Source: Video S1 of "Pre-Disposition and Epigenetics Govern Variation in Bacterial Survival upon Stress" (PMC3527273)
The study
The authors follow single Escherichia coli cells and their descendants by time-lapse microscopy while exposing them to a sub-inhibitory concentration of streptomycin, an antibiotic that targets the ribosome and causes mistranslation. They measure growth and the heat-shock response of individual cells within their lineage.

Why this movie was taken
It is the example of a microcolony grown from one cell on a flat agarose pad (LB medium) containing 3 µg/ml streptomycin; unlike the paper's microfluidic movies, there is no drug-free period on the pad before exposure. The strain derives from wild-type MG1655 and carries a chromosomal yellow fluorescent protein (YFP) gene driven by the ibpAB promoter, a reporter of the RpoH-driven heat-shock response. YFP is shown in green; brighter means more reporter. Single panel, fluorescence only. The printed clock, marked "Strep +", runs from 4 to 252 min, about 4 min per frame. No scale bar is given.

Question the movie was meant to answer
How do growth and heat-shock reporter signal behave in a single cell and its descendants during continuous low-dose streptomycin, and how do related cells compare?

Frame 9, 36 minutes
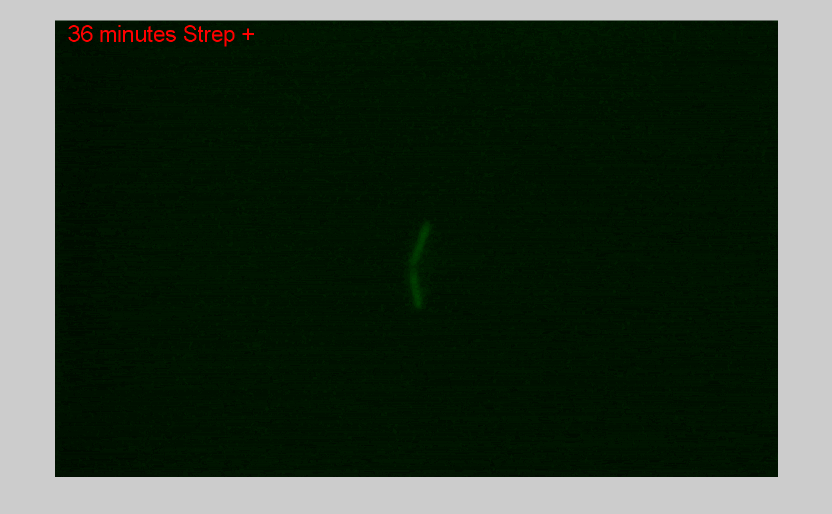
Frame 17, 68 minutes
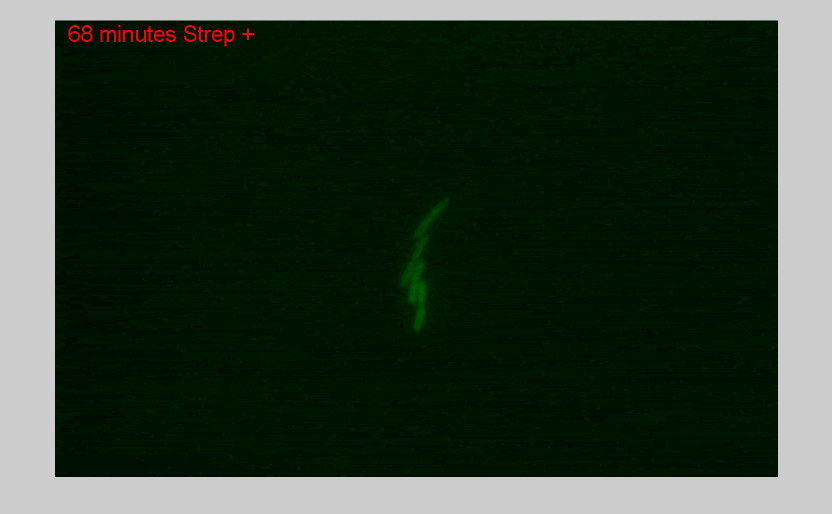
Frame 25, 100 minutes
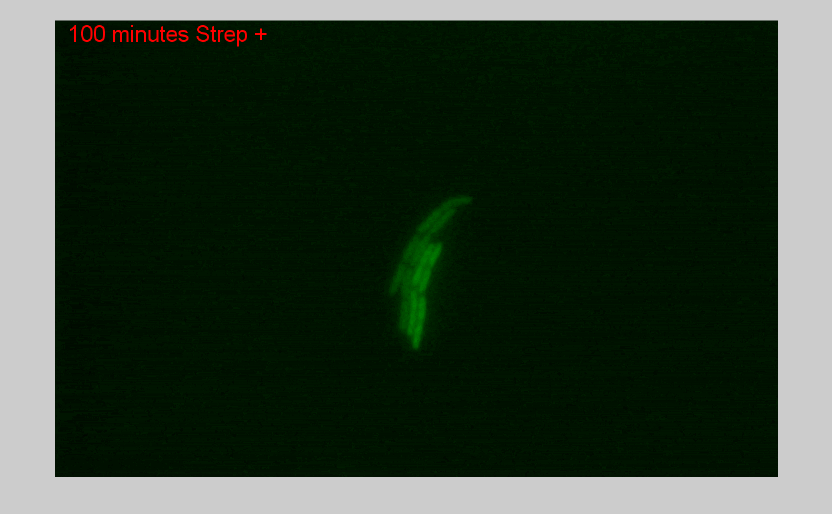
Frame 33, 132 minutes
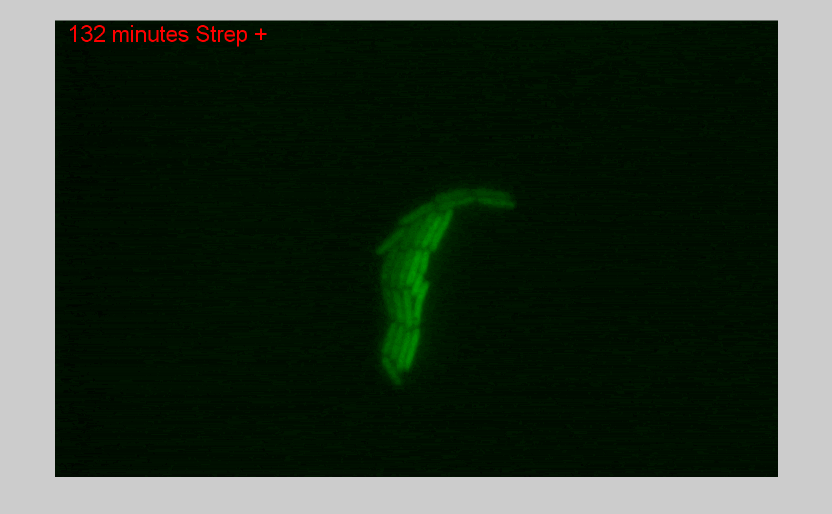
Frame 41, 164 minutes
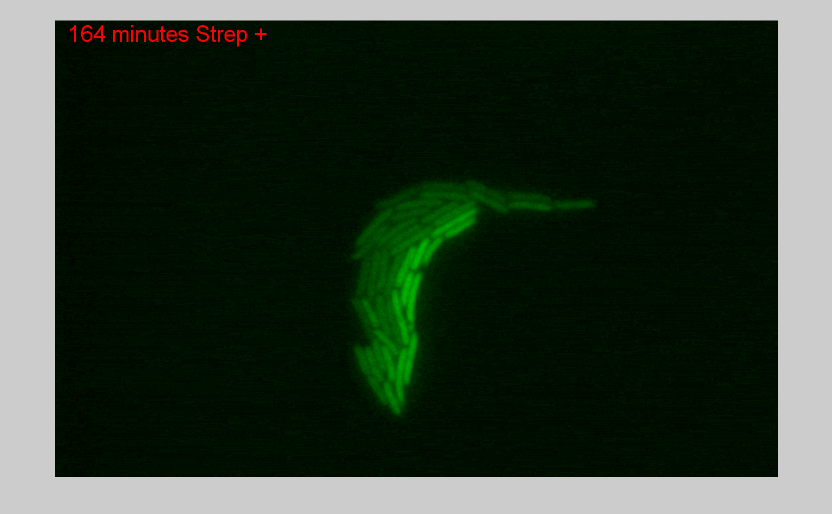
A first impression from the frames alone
Reporter synthesis diverges at least one generation before growth diverges. Seen: the bright branch gains signal from about 48 min yet roughly doubles in length between 68 and 100 min, like the colony; it lags only after about 100 min. Inference: slower dilution cannot start the difference, so faster synthesis comes first. The reporter may give early warning of later growth loss, or the heat-shock response may hold growth up until damage passes its capacity.

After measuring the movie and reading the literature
Stress reporter rises before marked growth loss
In one E. coli microcolony on low streptomycin, one of the two daughter families made more heat-shock reporter from about 52 min and its brightest quarter clearly fell behind in growth only after about 96-104 min, but a small earlier growth deficit cannot be excluded and two other movies did not show that brightness predicts later growth at that stage.

This is one pair of sister branches in one colony. The decisive tests (a constitutive second colour, changed RpoH or chaperone levels, many founders) cannot be run on these movies, and the prediction test that could be run in two other movies did not support early warning.

The first cell splits at about 16 min into T and B. B founds the bright branch, and within it B2 is brightest. I fitted each cell as a blurred rod and followed length and signal. Until 48 min the halves have nearly the same signal per length (B/T 0.94-1.11). At 52 min the ratio is 1.19, and 1.26-1.37 at 60-72 min. Over 48-72 min B makes about 32% more signal per length; before 40 min it made no more. B2 still doubles, from 44 to 88 px between 64 and 92 min, near the colony's rate of 0.0255-0.0277 per min. From 96 to 152 min it grows at about 0.012-0.018 per min against 0.020-0.024 for the colony. What the reader saw is there.

The inference that slower dilution alone cannot start the difference holds by size: the largest early growth gap would raise concentration by about 8%, and the rise exceeds 20%. The title's stronger claim, that growth diverges a generation later, does not hold strictly. B is slower than T at 16-40 min, before it brightens, and 12% slower at 48-72 min; both B halves are below both T halves. "Reporter first" is safe only for the large growth loss.

In S2, brightness at 42 min did not predict later growth (rho -0.04 and 0.04, 21 sub-lineages), and the bright quartile was already slightly slow beforehand (0.93). Grouped backwards, lineages brightest at 78 min were 1.37-fold brighter at 42 min, with growth 0.97 before and 0.79-0.80 after. S3 showed no relation in 13 sub-lineages. Per cell, 1 of 16 tests of brightness against next growth was below 0.05.

The paper describes the branches as differing in both traits from the first division. Figure S4 shows fluorescence spread at 60 min with little link to growth, and a strong link at 90 min; Figure 2 shows no clear lead. Little is left as new beyond the timing in this one lineage pair.

My reading, as inference: the reporter responds to damage that hardly slows growth, and growth falls as damage accumulates. Whether the response props growth up is untested.

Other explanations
(1) A small growth deficit precedes or accompanies induction, both from one damage state. For: lower B slopes at f4-10 and f12-18 and a longer first cycle, about 34 against 28 min; in S2 the quartile bright at 42 min was already slower in the preceding 18 min (0.93x), and low growth in a window goes with higher brightness at its end (partial r -0.30 to -0.60 at 8 of 8 time points), though dilution alone would give that. Against: the T/B length ratio hardly moves while brightness diverges, and early septum positions are uncertain. About 50%, and compatible with extra synthesis.
(2) Slower dilution alone. Against: at most about 8%, and production per length is 32% higher. About 5%.
(3) General rise in expression, or an imaging artefact (neighbour glow, focus, edge position). Against: B is bright at f13 while still nearly a single-file chain, and B2a stays bright after sliding to a new position; the paper reports no positive rrna-ibpAB link after stress. No second colour in this movie. About 10%.
(4) The heat-shock response holds growth up until its capacity is passed. Untested here. The paper's report that higher basal response goes with frailer progeny argues mildly against it. About 10%.

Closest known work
Nearest, opened: PMC3527273 (source). Same: the bright lineage becomes slow, and the fluorescence-growth correlation strengthens from 60 to 90 min (S4). Left as new: only the tracked production and elongation timing in one lineage pair.
PMC12172483 (opened, passages): E. coli stress-gene reporters; growth changes anticorrelated with fluorescence after a delay, before antibiotic. Order and stress differ; no heat-shock reporter seen in the passages read.
PMC6112618 (search abstract only): sublethal streptomycin among stresses giving protein aggregates inherited over generations; no reporter-to-growth timing in the abstract seen.
PMC12802146 (search abstract only): aggregates and growth decline in ageing E. coli; no drug reporter timing seen.
PMC9168488 (tried, not in the open collection): gene expression and growth in E. coli stress response; unread, overlap unknown.

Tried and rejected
An area mask including the grey border distorted colony area; redone within the panel. Fits in crowded frames from f24 and jittered fits from f21 were unstable and not used for rates. Half-maximum lengths at f41 failed. Outline thresholds of 55-60 left gaps in S2/S3 cells; a red threshold of 25 closed them, and tracking linked 82-100% of cells per sampled step, 71% at S2 f72.
Per-cell tests, 16 time points over two movies, uncorrected: brightness against the next 18 min of growth reached p below 0.05 at 1 of 16, S2 60 min (r -0.26, p 0.01, n 92; partial on previous growth -0.36, n 76). One in 16 is near chance. S2 54 min brightness against growth 18-36 min later: r -0.32, p 0.05, n 37. Complete-lineage tests keep only 21 of 49 (S2) and 13 of 59 (S3) sub-lineages; the one p below 0.05 is brightness at 78 min against growth in the same, preceding window (rho -0.49, p 0.025), which dilution can explain.

